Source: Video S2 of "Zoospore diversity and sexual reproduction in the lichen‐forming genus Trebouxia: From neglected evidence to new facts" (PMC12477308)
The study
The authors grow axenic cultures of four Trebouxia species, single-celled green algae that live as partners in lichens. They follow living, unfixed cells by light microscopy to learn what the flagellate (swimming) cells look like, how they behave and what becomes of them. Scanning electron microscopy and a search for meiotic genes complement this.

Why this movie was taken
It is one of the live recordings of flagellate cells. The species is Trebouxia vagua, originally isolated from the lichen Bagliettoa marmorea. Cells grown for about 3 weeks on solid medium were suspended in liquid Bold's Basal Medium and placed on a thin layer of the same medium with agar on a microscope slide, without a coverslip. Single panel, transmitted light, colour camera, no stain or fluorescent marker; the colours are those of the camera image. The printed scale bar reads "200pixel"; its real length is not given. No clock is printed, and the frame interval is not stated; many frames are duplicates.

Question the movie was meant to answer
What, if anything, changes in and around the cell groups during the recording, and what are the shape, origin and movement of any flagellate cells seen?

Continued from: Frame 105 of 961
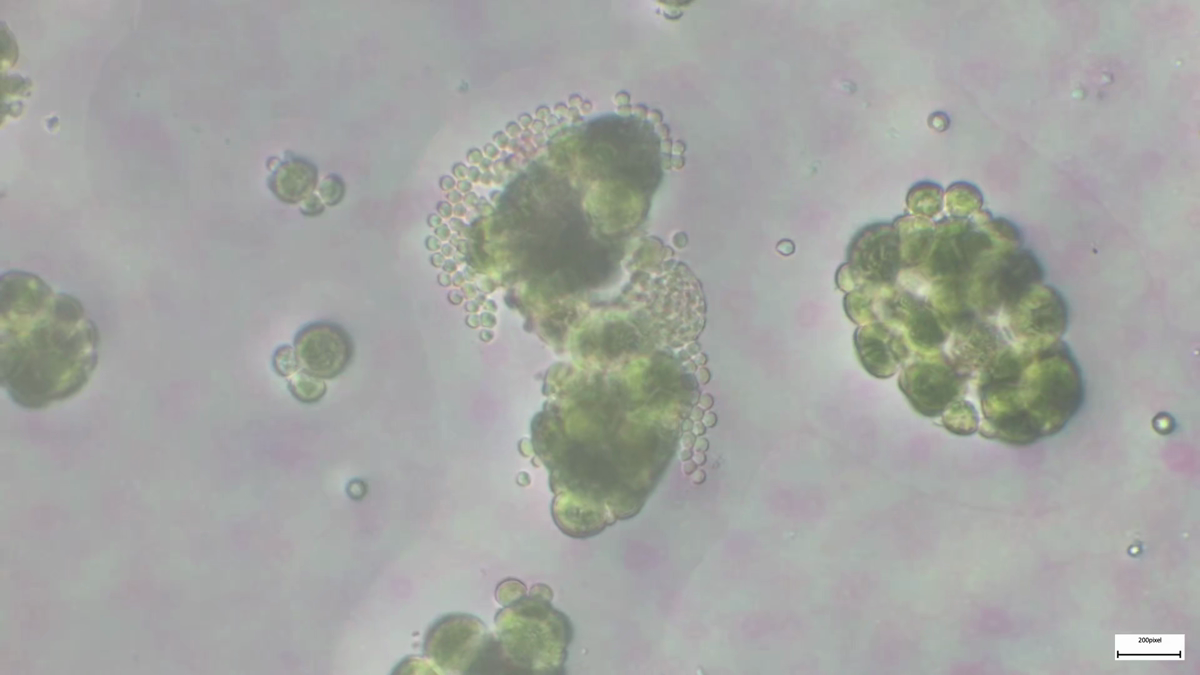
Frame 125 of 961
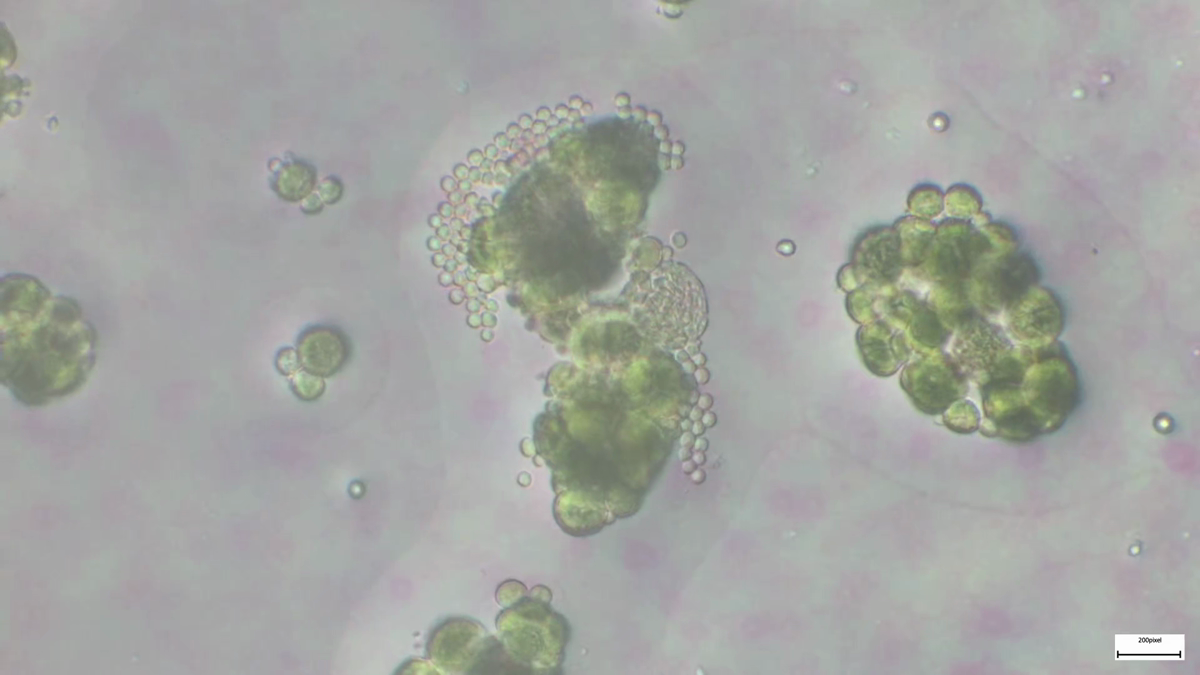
The pale sporangium is larger again and now shows its contents clearly: a crowd of narrow, differently angled daughters packed inside a closed, smooth margin. Their elongated outlines suit naked flagellates better than the round, evenly spaced fringing cells, which are probably walled or settled. A focus change sharpens the whole field and explains much of the new look, so the rearrangement here says nothing about turning. The outward creep of the margin, however, runs on evenly before, through and after the refocusing, so the swelling itself is real.

In the compact group, the fine-grained body between large green cells resolves into many small, separate bodies, quite unlike the lobed chloroplasts around it. This supports a second sporangium by structure, without any sign of motion. The upper lobe's dark mass now bounds the narrowing clear gap with a smooth, convex edge, as a swelling body would. No flagella are resolved, and no daughter is escaping or swimming.

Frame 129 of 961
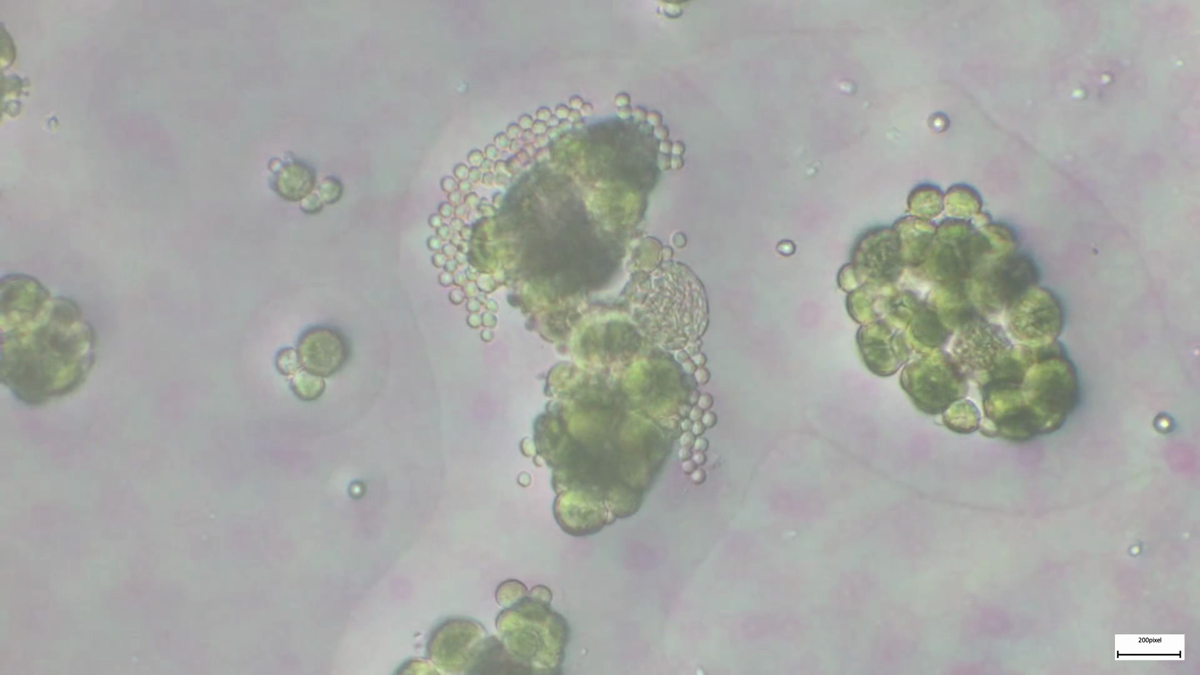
The sporangium's daughters stay packed in an intact envelope, and their arrangement hardly changes over these four frames. Individual slanted bodies keep their angles and neighbours, so the elongated outlines seen here are a resting shape of crowded cells and not a momentary view of cells spinning past one another. That shape still favours naked flagellates over round, walled spores, but there is no sign that they beat or flex.

The envelope's margin stays smooth and closed and moves outward only minutely, in step with the slow swelling. In the compact group, the candidate second sporangium keeps its many small bodies in place. No daughter escapes, and no swimmer appears in the medium.

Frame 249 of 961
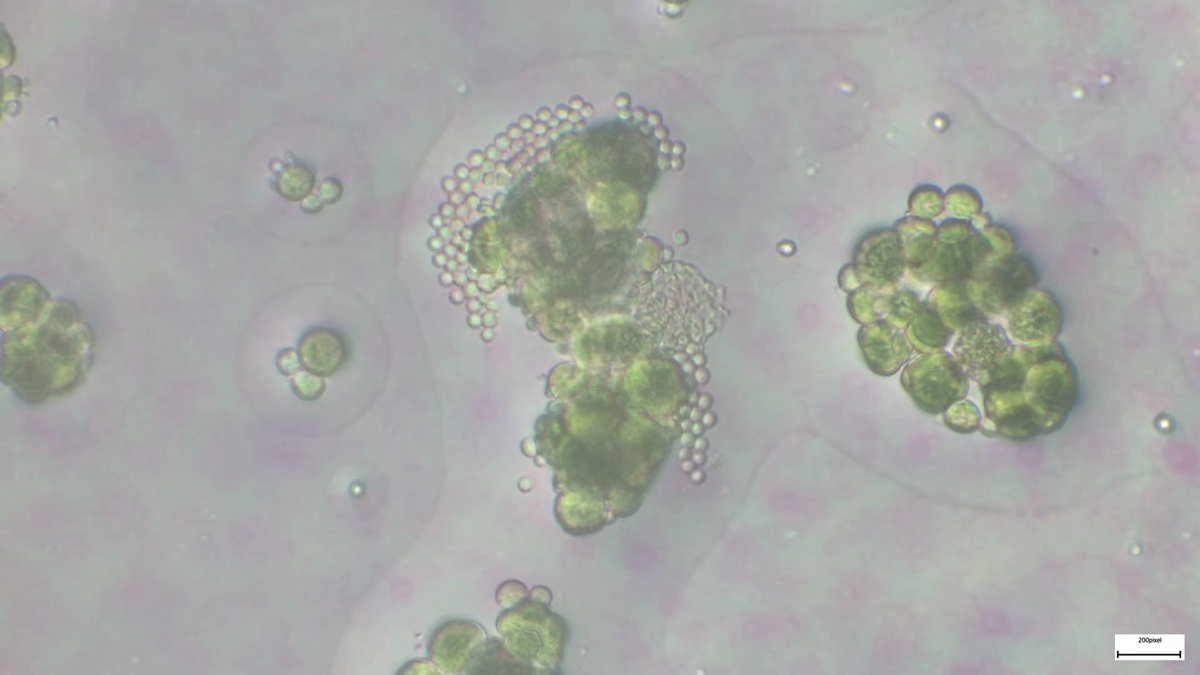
The pale sporangium is opening after a long, even swelling. Its free margin stays smooth until about frame 185, rises into a bump by about 190, and forms a point by 215. The first rod-like daughter projects there at about 225 and lies along the outside by 235; by the end several project into the medium. The rest stay crowded behind, keeping their neighbours while drifting outward, so the envelope gives way at one place under a packed brood rather than dissolving all round. The daughters' shape, now seen outside the pack, favours naked flagellates over round autospores. Flagella are unresolved, and none has swum free.

The upper dense lobe changes too. Its dark mass advances nearly a small-cell diameter across the clear gap with a smooth, convex front, almost closing it and crowding the small green cell there. Its interior lightens to show rounded and curved outlines. Other groups do not spread, so this is local, and a second swelling sporangium is the likeliest explanation.

The compact group's candidate looks more distinct because the field is sharper; it releases nothing. The fringing cells keep their rows.

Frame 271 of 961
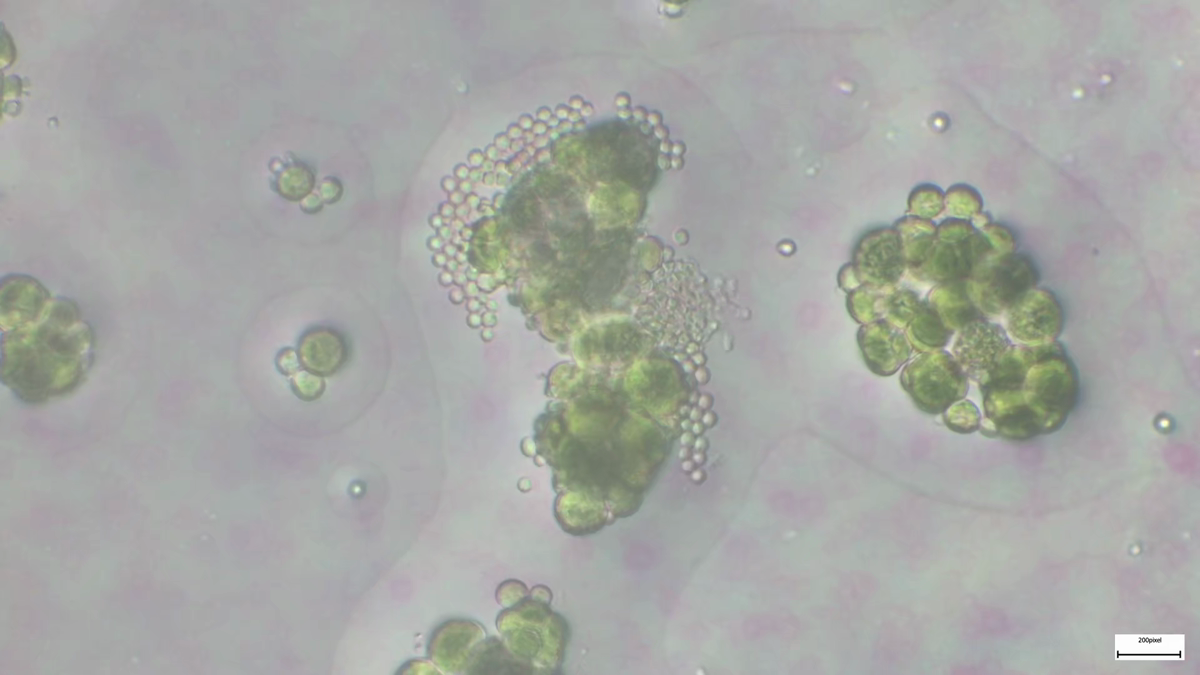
The sporangium is now releasing its daughters: several slender, rod-like cells have separated from the pack and lie about a cell length or two out in the medium. They come out a few at a time, first lining the free margin, then fanning outward and downward along it. The exit is therefore broader than the single point I described, so the envelope has probably torn or softened further along that side. Behind them the pack loosens and gaps open between daughters.

The escaped cells stay narrow without the crowd pressing on them, so elongation appears to be their own shape, as expected of naked flagellates. They creep outward rather than dart away. Flagella may be beating weakly in a thin water film or sticky matrix, or the cells may simply be pushed out from behind; flagella remain unresolved. The round fringing cells beside them hold their rows, so a bulk current is unlikely.

The upper lobe and the candidate sporangium in the compact group release nothing.

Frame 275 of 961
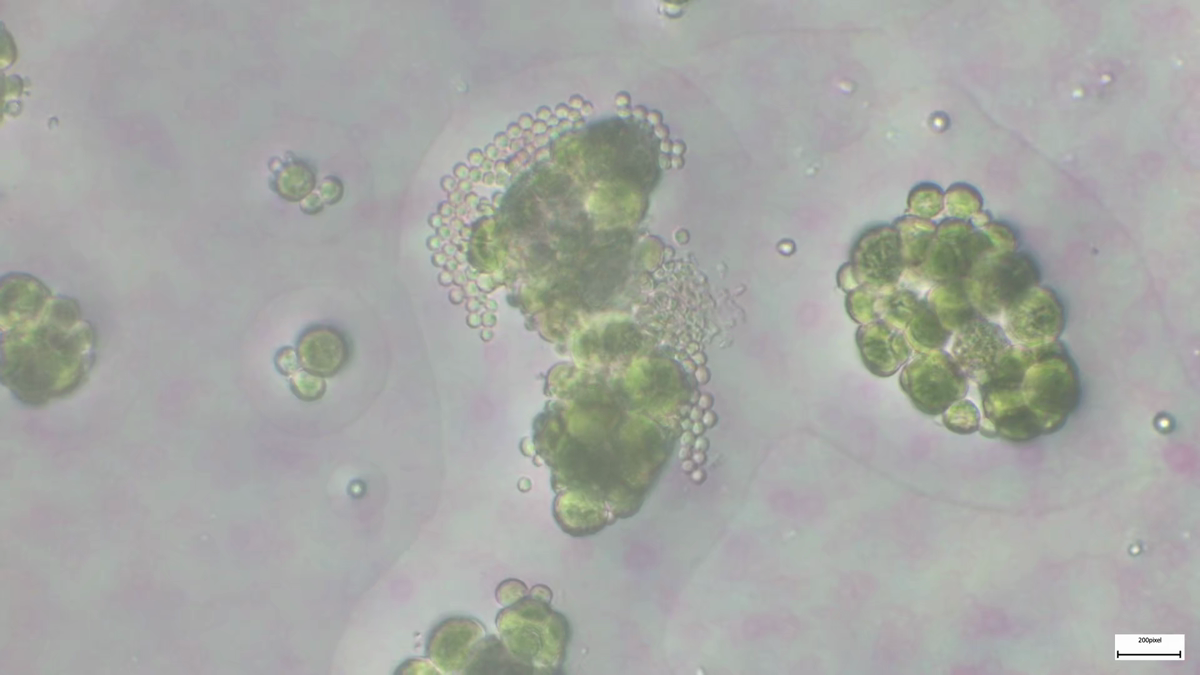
The released daughters keep changing their angles just outside the open sporangium, but over these four frames the cloud spreads little further. The outermost slender cells turn and bend away from one another, while most of the pack behind them still keeps its order. So the cells that have left the crowd are mobile, and those inside remain held by neighbours or by a matrix. Reorientation with little net travel suggests weak flagellar beating or flexing in a shallow film; flagella are unresolved, and none swims free.

The large groups and the faint rings around lone cells change in sharpness together, which is a shift of focus: the groups keep their outlines and the rings, probably the edges of small water films, keep their size. There is no evidence that the film is draining or pressing the daughters out. The upper lobe, whose dark mass now nearly touches the opened sporangium, remains a possible second brood. The candidate sporangium in the compact group stays closed.

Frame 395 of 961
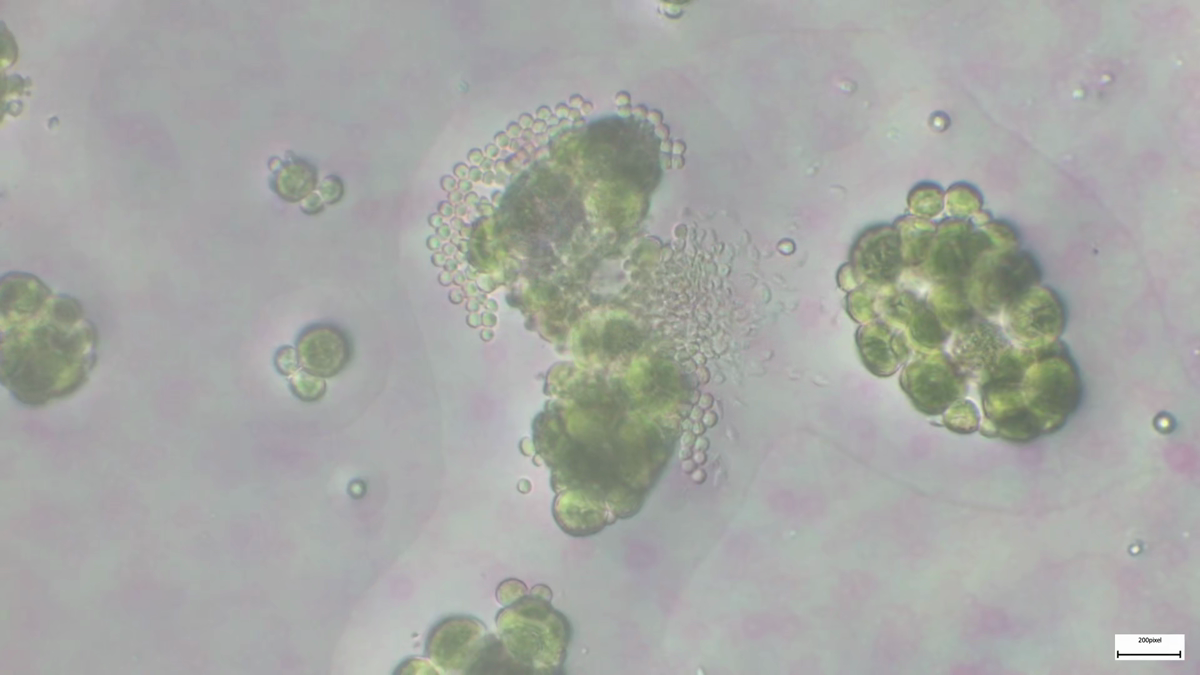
The brood escapes in two stages. First, single slender cells leave the cloud and become free swimmers: from about frame 331 they move smoothly into the open medium, each advancing only a fraction of its length between neighbouring views, and some reach the compact group by about 365. The round lone cells stay put, so self-propulsion, probably flagellar, explains this better than a current.

Then, between about frames 371 and 387, the crowd suddenly surges. Its ordered rows break up, many fresh elongated cells fan out from the side of the upper lobe, and the cloud enlarges by about a fifth, while the fringing cells and other groups do not move. At the same moment the dark material in the upper lobe gives way to a paler, fixed pattern. Before this, a thin round outline with a clear interior had appeared there. Most likely a second sporangium in the upper lobe, or a deeper part of the first, discharged into the cloud and left an emptied wall. In a companion recording of *T. decolorans*, a swollen sporangium likewise discharges abruptly and leaves a clear shell.

The compact group's candidate remains closed.

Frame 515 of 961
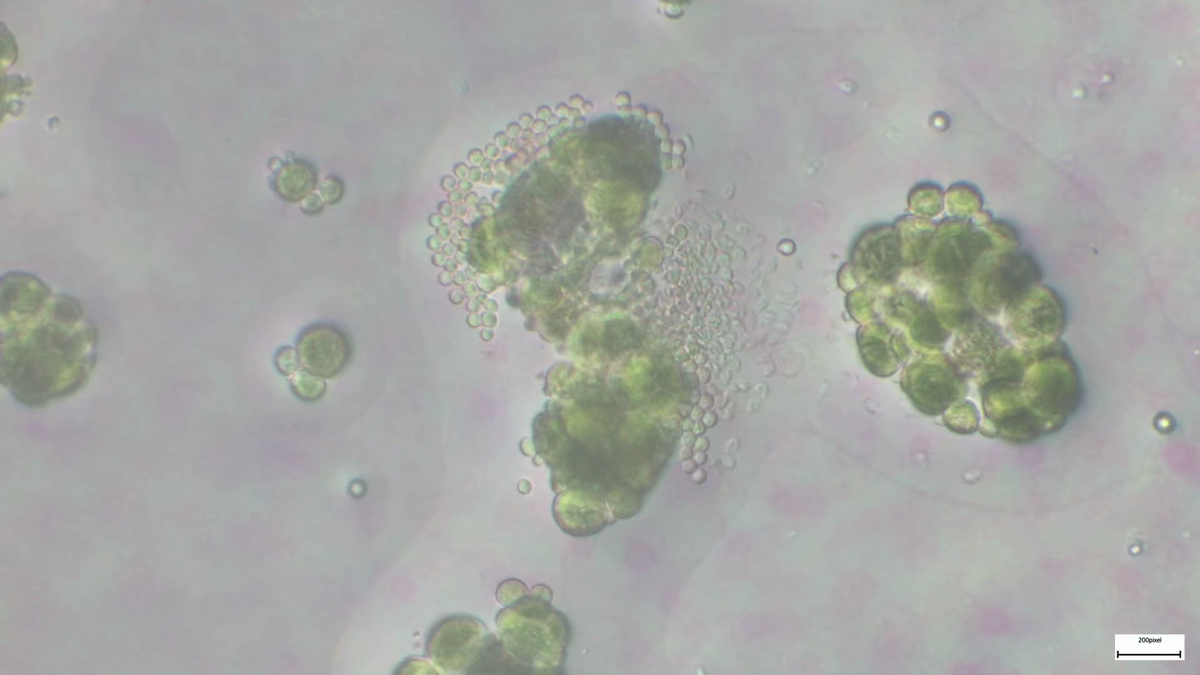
The released brood disperses mainly as individuals, and the cloud goes on spreading after the surge. It extends along the upper lobe and past the fringing row. Unlike before, its core is not static: daughters there now jostle and change neighbours continually, so crowding rather than a rigid matrix probably slows their departure. At the edge the cells are slender, and several are curved into commas or crescents, which suits flexible, naked cells better than walled spores. Singles turn up beside and below the compact group, and from about frame 467 also at the waist on the opposite side of the central group. The round fringing and lone cells hold still, so swimming remains the best explanation, although flagella are unresolved.

No pairing or fusion is discernible, so the frames cannot tell zoospores from gametes. The upper lobe has stopped lightening, and its clear space keeps its size, as expected if whatever emptied there has finished. The candidate in the compact group remains closed.

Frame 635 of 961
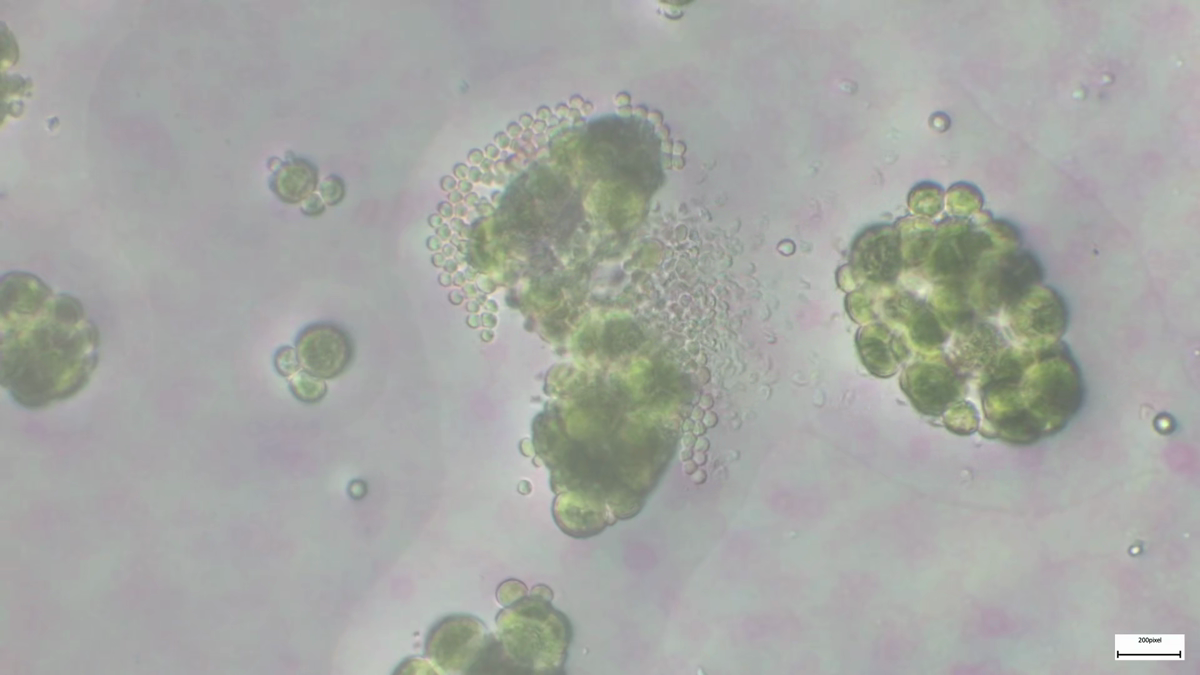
The brood keeps dispersing one cell at a time, and the swimmers now range farther. Slender or comma-shaped daughters cross the gap to the compact group, line its near and upper margins, and appear briefly beyond its far side; about twice as many are near that group as before. Others swim at the waist on the far side of the central group. The round fringing and lone cells hold still, so self-propulsion remains the best explanation, although flagella are unresolved. Arrival is probably by chance in a shared shallow water film; nothing shows attraction.

The crowded core changes little in extent, so departure is slow and gradual after the earlier surge, although its cells keep jostling. Many core daughters show rounder, oval outlines, while those at the edge stay slender. They may be end-on, or rounding up as they lose motility; focus could also contribute. No pairing is discernible, so zoospores and gametes remain indistinguishable.

The clear space in the upper lobe is unchanged apart from a slight narrowing, like an emptied wall or gap. The compact group's candidate stays closed.

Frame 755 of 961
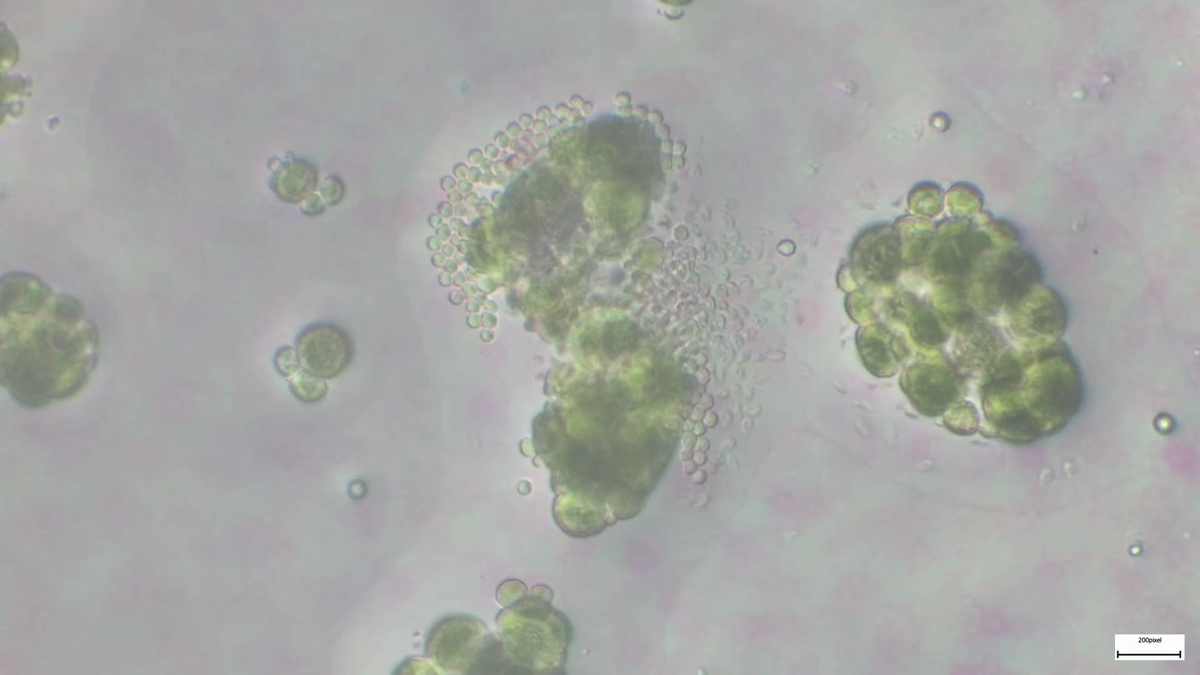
The brood drains slowly from the opened site: daughters keep leaving singly, and gaps widen among those that remain. This is clearest along the upper lobe, where one round cell that holds its place stands out as its slender neighbours move away. The crowd still covers nearly the same ground, so it is loosening rather than emptying.

Swimmers turn up above, beside and below the compact group, a few beyond it, and others at the waist on the opposite side of the central group, at different places from view to view. The fringing and lone cells stay still. The scatter in several directions again fits self-propulsion, with no sign of a shared destination. Outside the crowd, daughters remain slender, oval or comma-shaped, as expected of naked cells; flagella are unresolved.

Two daughters sometimes lie close together below the compact group, but no fusion is discernible, so chance proximity suffices and gametes remain unproven. The compact group's candidate sporangium stays closed, and the upper lobe's clear space persists.

